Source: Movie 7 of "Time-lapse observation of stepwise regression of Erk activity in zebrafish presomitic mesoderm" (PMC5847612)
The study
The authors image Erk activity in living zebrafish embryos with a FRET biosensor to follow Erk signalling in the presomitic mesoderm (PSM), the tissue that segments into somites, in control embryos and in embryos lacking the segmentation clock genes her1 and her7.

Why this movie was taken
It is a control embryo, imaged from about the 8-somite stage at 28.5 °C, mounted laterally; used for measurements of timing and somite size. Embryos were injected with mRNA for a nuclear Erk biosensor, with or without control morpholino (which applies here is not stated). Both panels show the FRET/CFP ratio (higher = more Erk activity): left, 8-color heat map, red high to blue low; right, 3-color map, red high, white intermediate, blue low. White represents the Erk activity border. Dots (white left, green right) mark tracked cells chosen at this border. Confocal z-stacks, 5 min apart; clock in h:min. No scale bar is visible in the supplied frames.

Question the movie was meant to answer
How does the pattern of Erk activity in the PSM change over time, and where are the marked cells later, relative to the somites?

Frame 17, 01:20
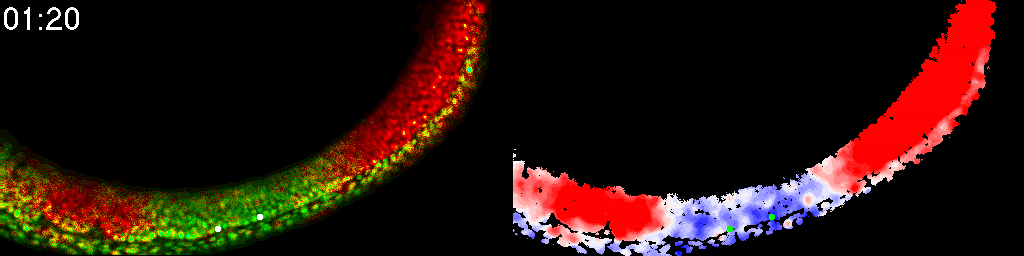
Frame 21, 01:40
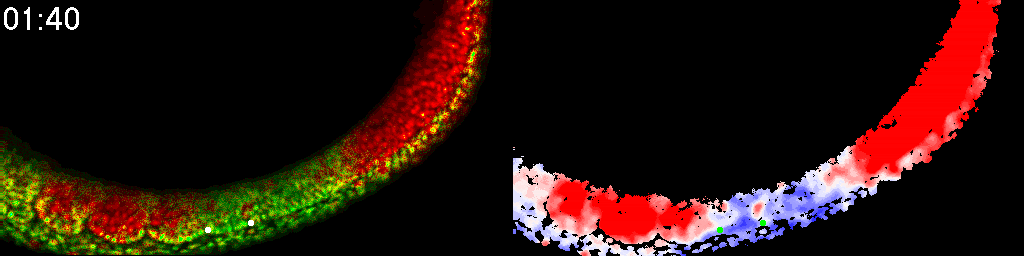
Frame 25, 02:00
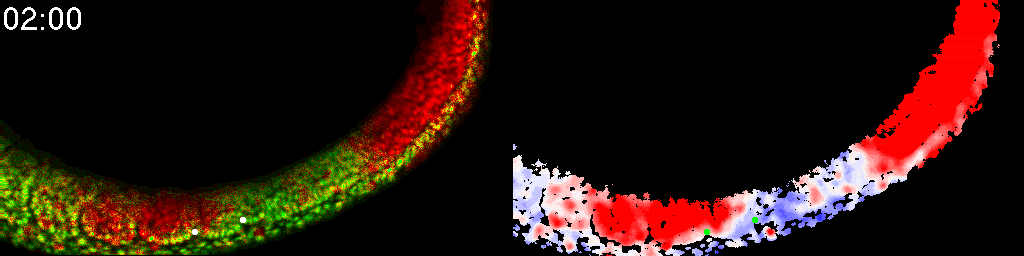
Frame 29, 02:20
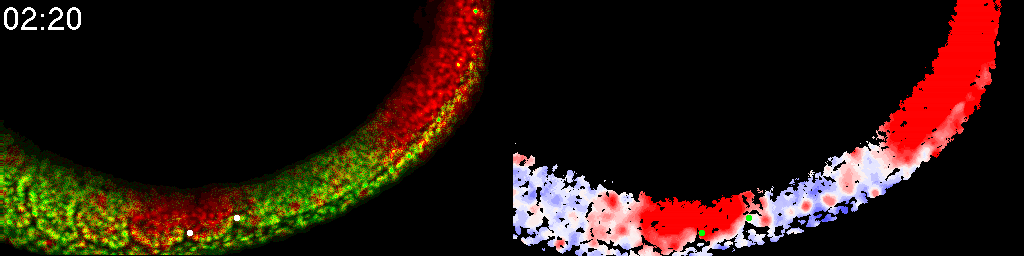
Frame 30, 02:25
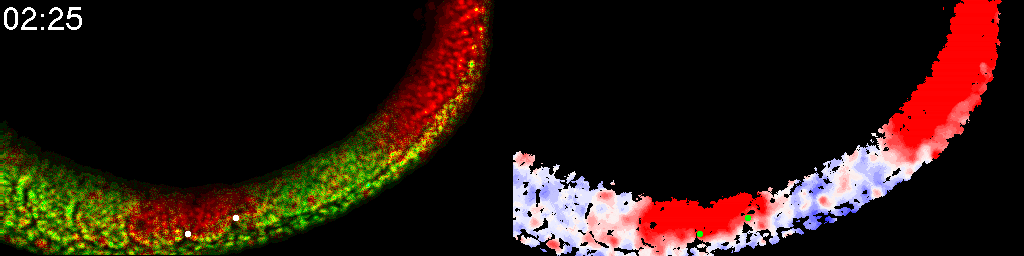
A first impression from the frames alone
Isolated Erk-high spots may pioneer each block's posterior end about one cycle before it fills. Seen: a small strongly active spot sits just anterior to the first tracked cell around 01:10-01:15. That place becomes the posterior end of the third block, which fills by about 01:40. Another spot sits just anterior to the second tracked cell around 01:30-01:45, at the future posterior end of the fourth block, which fills by about 02:10. Further spots lie about one somite length posterior to the second cell around 02:05-02:15, roughly where the fifth block should end. The repeat of place and lead time suggests the spots may not be random. Inference: boundary-proximal cells could regain Erk a cycle early and seed the block, for example by local ligand release. Weak points: there are only two completed cases, and the spots could be neural, mitotic or dying cells. A spot just posterior to the second cell at 01:55-02:00 does not fit well.

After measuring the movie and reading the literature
Brief Erk-sensor spots do not foretell somite ends
Brief single-cell flashes on the Erk sensor in the quiet zone ahead of forming somites are real, but the two that prompted the idea fade before their somite lights up and the spots show no detectable line-up with somite boundaries; some look like dividing cells, which are known to trigger this type of sensor.

Between the posterior PSM, where Erk is high, and the newly forming somites, where it rises again, lies a quiet zone. The first reader noticed isolated active spots there and proposed that they are pioneers seeding each somite's posterior end.

Two limits come first. No embryo carries a mitotic marker, and the one MEK-inhibitor movie examined was inconclusive, so the cause of the spots is untested. The boundary test rests on one embryo; Movie 4 is the same recording reversed.

The spots are real. In a frame carried by the two tracked cells (S12/S13 and S13/S14 borders) I found 31 tracks, 14 lasting at least two frames. Similar spots occur in two of two other embryos, including a clock-deficient one.

The seeding pattern does not hold. The first key spot lies about two thirds of the way along S12, not at its end; the second does lie at its boundary. Distance to the nearest boundary is not significantly smaller than random (31 tracks, p = 0.14; the 14 at or ventral to dot level, p = 0.07; 0.2-0.5 at other thresholds). Lead times in four cases run from 5 to 50 min. In two of two completed cases the hot site cooled before the block filled: +153 to -133 and +178 to -59. The block then arrives as an advancing front. If 30% of spots were seeded near boundaries, this test would have found it only 36% of the time.

What are the spots? Some look like dividing cells: a compact bright nucleus becomes a larger, dim red body, as expected when a nuclear reporter is released. But the full sequence was seen in only 2 of 14 multi-frame tracks, both beyond the cleft, and partly in 5; 7, including the first key spot, do not show it. Movie 3 adds one full and one partial case. Fifteen of 56 detections are as bright as their neighbours, which open mitosis does not explain, and many dim ones could be ratio noise.

The source paper does not discuss the spots, though one is visible in Fig 3 and a spike appears in Fig S1. The nearest published result is from the same laboratory: an ERK FRET sensor lights up in blastula cells entering M phase even under MEK inhibition, possibly through Cdk1.

I conclude that these are brief single-cell sensor events with no shown role in seeding somites. Mitosis is the leading cause (about 60%), with real Erk pulses and noise as live rivals. Single hot cells in this reporter should not be read as early Erk activation without a mitotic marker or MEK inhibition.

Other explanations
1. Pioneer/seeding cells (about 4%). For: E lies at the boundary, p = 0.07 subset, A and E precede filling. Against: 2 of 2 completed cases cool before filling; lead 5-50 min; A mid-somite; no register in all tracks. Not excluded for a minority.
2. Genuine brief single-cell Erk pulses without boundary role (about 16%). For: bright spots (A, T9, T11, T13) show no dim mitotic body. Against: nothing decisive; would need MEK inhibition.
3. Ratio noise in dim pixels, tissue gaps or display scaling (about 14% as the main cause; likely for many one-frame and edge detections). For: the colour scale spans only 1.0-1.3 (Fig 3); 38 of 56 detections are dim; T0, T1 and T4 are at edges or in very dim tissue; Fig S1a's line plot shows comparable spikes. Against: A, E, G and T10 persist several frames with high contrast.
4. Dying or extruding cells (about 6%). For: compact red stage and dark surroundings of G and T12. Against: no persistent debris seen.
Repeated or spliced frames: not seen (frame differences 6.0-8.9).

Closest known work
Nearest: PMC6337290 (passages opened). Same laboratory, zebrafish ERK FRET sensor: patchy single-cell rises at M-phase entry, remaining under PD184352, attributed to possible cyclin B/CDK1 action. Differs: late blastula, cytoplasmic (NES) transgenic sensor. Left as new here: only that similar-looking transient spots occur in the segmenting PSM and the adjacent dorsal layer with the nuclear sensor, cause unproven.
PMC7615346 (passages opened): Erk-KTR off-target Cdk1 activity; P-Erk lost at mitosis in zebrafish. Differs: KTR, early embryo.
PMC6361423 (passage opened): model of ERK noise in somite formation; no pioneer cells in the passage returned.
PMC4337632 (abstract only): mouse skin ERK bursts that spread between cells, frequency correlated with division rate.
Searches for early Erk reactivation in somite boundary cells found none.

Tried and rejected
- Movie 4 as a replicate: identical pixels reversed. Movie 6 mirrors Movie 8.
- Generic detector on all of Movie 3: too many edge and arrowhead hits for a rate.
- MEK-inhibitor Movie 2: inconclusive.
- 'Most spots are mitotic' at 80%: lowered after scoring every multi-frame track (full sequence 2 of 14).
- Linking E to one cell across frames 19-23: uncertain.
- Fill times beyond s about 2.4: unusable, as the region starts inside the posterior red zone.

